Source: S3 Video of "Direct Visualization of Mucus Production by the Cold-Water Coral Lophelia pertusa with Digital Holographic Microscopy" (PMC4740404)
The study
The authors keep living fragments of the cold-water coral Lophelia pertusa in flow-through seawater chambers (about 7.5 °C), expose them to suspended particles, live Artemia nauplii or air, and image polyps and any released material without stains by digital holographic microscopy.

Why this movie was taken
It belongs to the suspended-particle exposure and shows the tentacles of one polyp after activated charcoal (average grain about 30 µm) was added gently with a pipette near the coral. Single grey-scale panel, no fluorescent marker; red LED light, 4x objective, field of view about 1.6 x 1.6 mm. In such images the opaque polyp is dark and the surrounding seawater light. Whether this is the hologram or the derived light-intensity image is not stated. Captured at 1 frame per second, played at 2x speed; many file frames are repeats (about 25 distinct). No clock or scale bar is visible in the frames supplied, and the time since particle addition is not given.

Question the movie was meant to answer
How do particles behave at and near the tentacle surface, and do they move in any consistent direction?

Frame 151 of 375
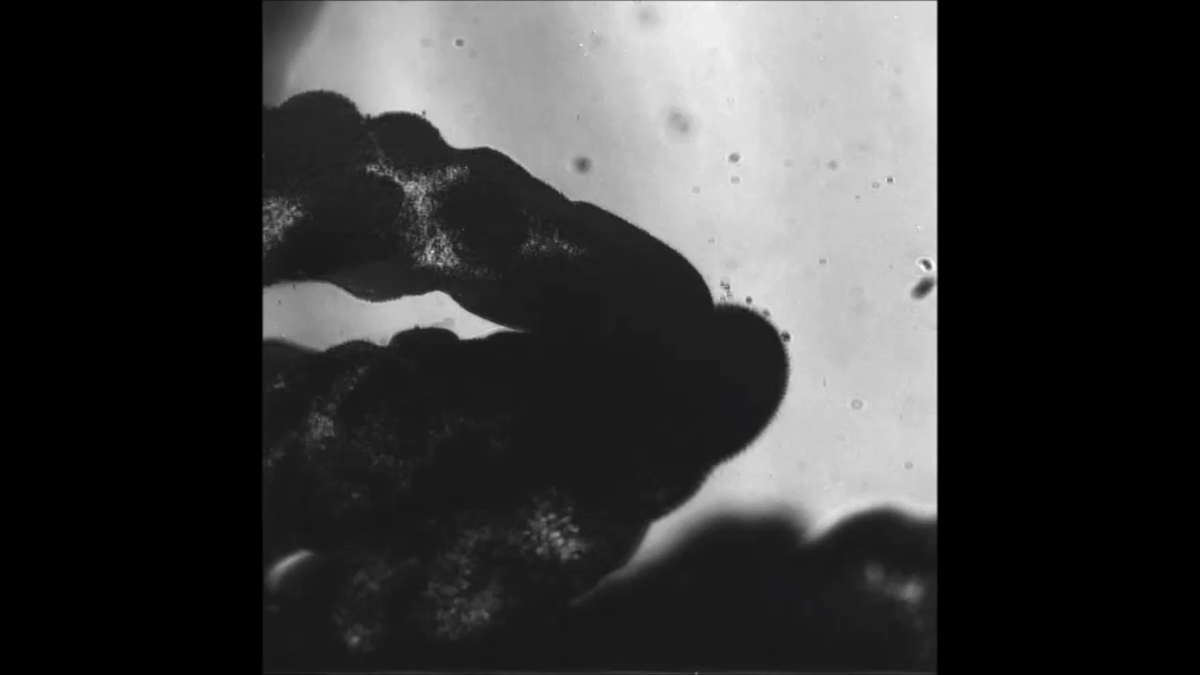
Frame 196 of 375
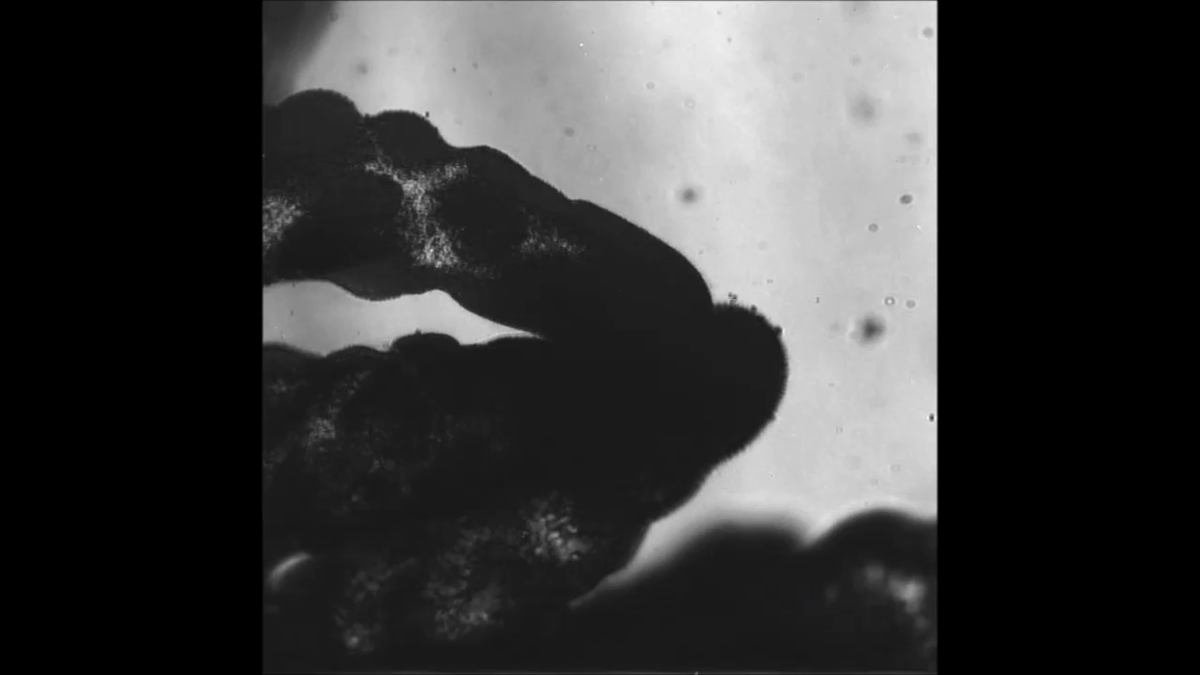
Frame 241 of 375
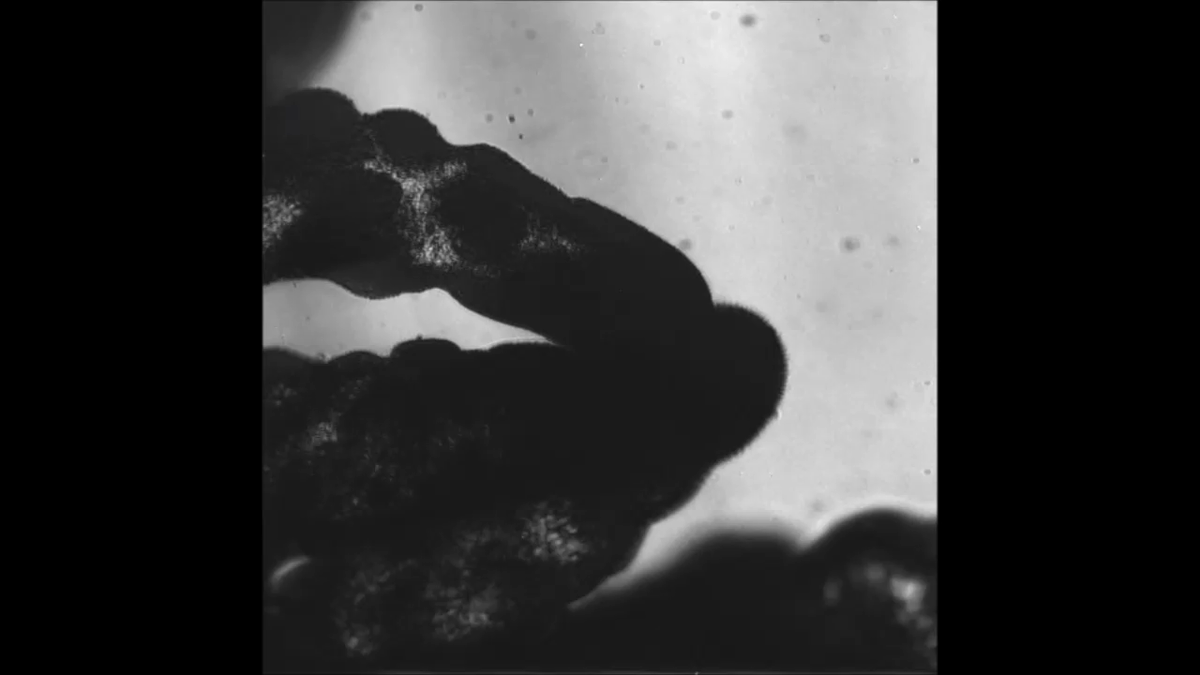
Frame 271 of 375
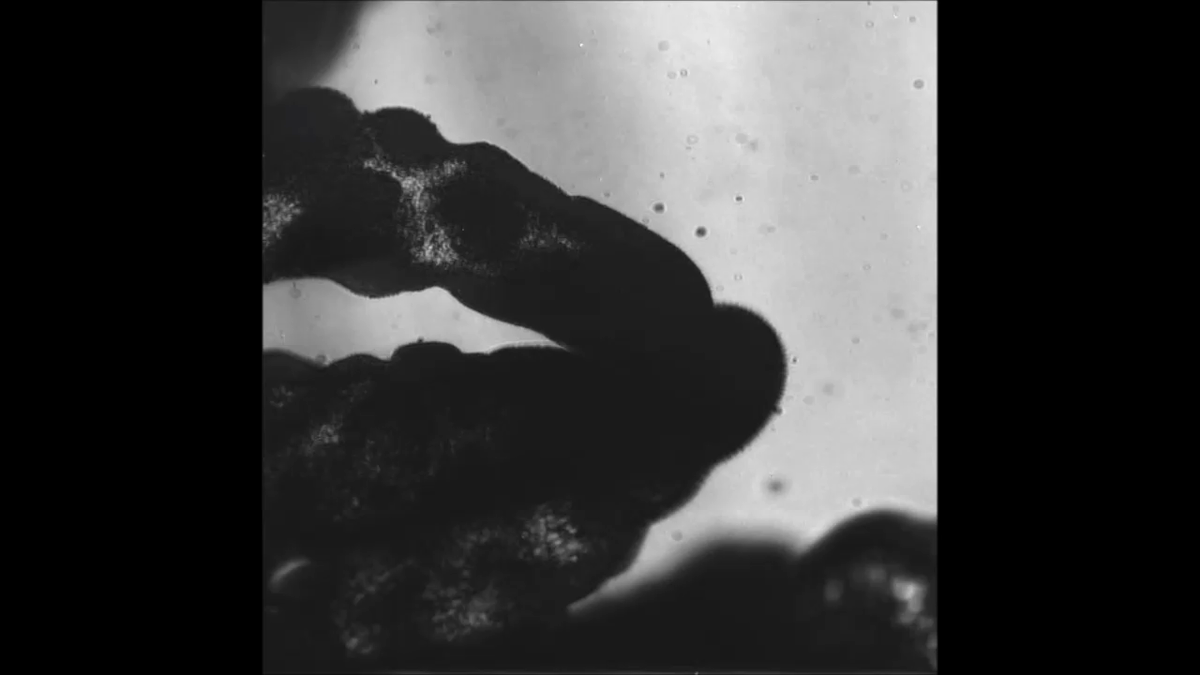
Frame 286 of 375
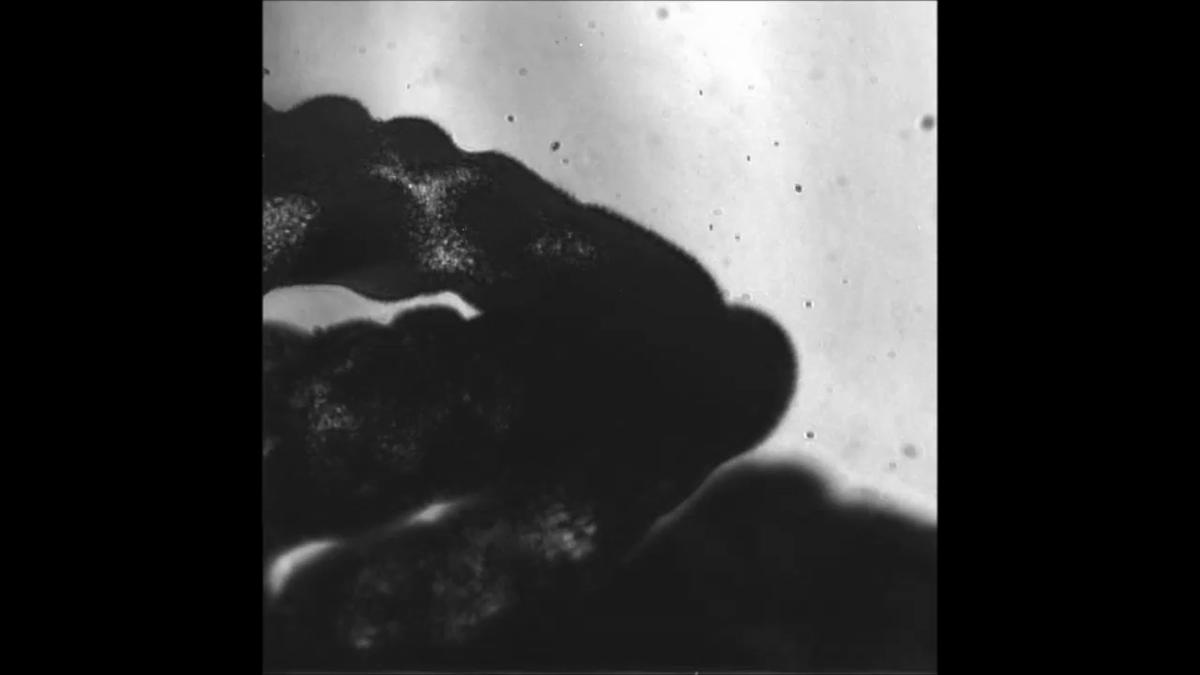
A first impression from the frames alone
Grains sink on one edge while a speck emerges on the other: a hidden roll of the tip or circulation around it. Seen: the shoulder and leading-edge grains flatten into the outline from about 186 to 241. A speck appears on the opposite edge at about 196, then creeps toward the apex. The outline barely changes. Inference: if the tentacle twists about its own axis, grains on one rim leave profile and others enter on the opposite rim without being shed. Helical ciliary carriage would look similar. Either links two events the notes treat separately and makes the tip's clearance only apparent. Independent arrival of the speck remains possible.

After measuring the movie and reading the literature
Coral tentacle tip carries grains out of sight
In one film of one cold-water coral polyp, charcoal grains on a tentacle tip slide and sink out of view while another grain appears on the opposite edge; tissue marks near by do not roll, so surface transport is likelier than twisting, but nothing shows that the two events are one circuit.

The decisive tests cannot be run here. The face of the tip turned from view is never seen, cilia are not resolved, and no tissue mark lies on the opaque tip. All that follows concerns one tip in one movie.

A coral tentacle must shed particles from tissue it also feeds with. The first reader saw grains sink on one edge of a tip while a speck appeared on the other, and proposed a hidden roll or circulation.

Both events are real. Over about five seconds (frames 158-233) 4 of 4 tracked grains or clusters, standing 6-15 px above the shoulder, fall to the outline and vanish into it. The underside speck is absent at 188, appears at 203, and grows from 2.4 to 4.6 px while creeping about 6.5 degrees towards the apex, mostly late. The outline moves about 2 px.

A roll is unlikely. Hiding the grains would take about 30 degrees and shift mid-face tissue by about 40 px. Marks on the upper and lower tentacles move 1-3 px during the sinking. Middle-tentacle marks move down 6-8 px, and its edge 7-10.5 px at 7 of 7 columns, which is bending. Three grains slide apexward and one the opposite way, so they are not one rigid body. Torsion confined to the tip remains possible.

The likeliest remaining cause is carriage over nearly stationary tissue, by cilia and perhaps mucus. That is inferred. Against simple steady carriage, 2 of 3 shoulder grains first moved outward and away from the apex, and turned back around a one-image jolt at frame 143. Mucus collapse or moving water could have contributed.

The link between the edges is not supported. No grain was followed across. Of two edge emergences, only one coincided with sinking, and the speck could have landed between images. S4 offers one loose analogue, a string crossing a tentacle; S1 and S2 show no comparable tip.

The file has a trap. Its last image joins its first, while the largest jump is at 285/286. The recording probably starts at 286, so the clean tip is its end and the grains 'returning' after 286 are its beginning.

The source already attributes S3 to cilia moving particles towards tentacle tips, and reports circular motion elsewhere. Figs 2, 3 and 7 do not show this event. Ciliary vortices are known in Porites. What is left is a detail of one tip; two viewing angles or cilia arrest would test it.

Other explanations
1. Roll or twist of the tip (about 7%). For: shoulder grains go out, turn back and sink, as an orbit seen edge-on would. Against: hiding a 15 px height needs about 30 deg, or about 40 px at mid-face (my geometry). Over 158-233 marks on the upper and lower tentacles (2 patches each) move about 1-3 px, and up to 5 px by 278, with correlation 0.88-0.97. Middle-tentacle marks move down 6-8 px by 233, with weaker matches (0.60-0.80), but its upper edge moves 7-10.5 px at 7 of 7 columns: bending, not roll. Local torsion confined to the unmarked tip is not excluded, and tip ownership is inferred. Outline texture stayed in register, but its pixel-grid control was ambiguous, so it does not count.
2. Grains ride on the sinking middle tentacle behind a fixed silhouette (about 8%). For: 3 of 4 grains and that tentacle go down in 158-233. Against: its edge also sank about 9-15 px over frames 8-128 while the shoulder grains went up.
3. Collapse or contraction of mucus holding the grains (about 15%; may combine with carriage). For: grains stand up to 15 px clear and descend together with shrinking spacing after the jolt. Against: they vanish wholly into the outline, and no mucus is visible.
4. Focus, jolt or display artefact, or unseen shedding between images (about 10%). Against: 158-278 is sharp with a stable outline, and heights fall gradually over 6 images.
Speck alone: landing from the water about 40%. For: images are 1 s apart and free grains can arrive between them. Against: no free grain near the spot at 188; the bump starts small and grows over 6 images.

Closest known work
Nearest: PMC4740404 (source, opened in part): same movie, same ciliary explanation, circular motion in other clips; the two-edge event is not described in the passages read. PMC7200650 (opened in part): Porites lutea; cilia-driven vortices near tissue, absent when cilia are arrested; introduction says cilia move particles to or from the mouth. Differs in species and in tracking water-borne tracers, not grains on a tentacle tip. PMC13319206 (opened in part): cilia on black coral tentacles and flow close to tissue; different taxon. PMC8863230 (search listing only): L. pertusa particle exposure. Gass and Shapiro et al. known only through the source's citations. Left as new: only the description of 4 grains sinking with a convergent, partly reversed path on one tip, and the apparent circular shift of the file.

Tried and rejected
Outline-texture lag as a twist test: control with displaced outlines ambiguous, not used. Free-particle displacement histogram: no clear moving peak, so no flow direction is claimed. Middle tentacle as carrier of the grains: opposite motion before frame 128. Forward template tracking of the apex grain from frame 8 locked on the tissue edge and was discarded; backward tracking and the outline profile were used. Darkness counts of string and emerging mass in S4 mix tissue with material and are not used. Literature searches found no report of a rolling tip. Corrected from the first draft: marks on neighbouring tentacles move up to 5 px by 278, not 4; only 2 of 3 shoulder grains rose early; S2 has now been viewed.

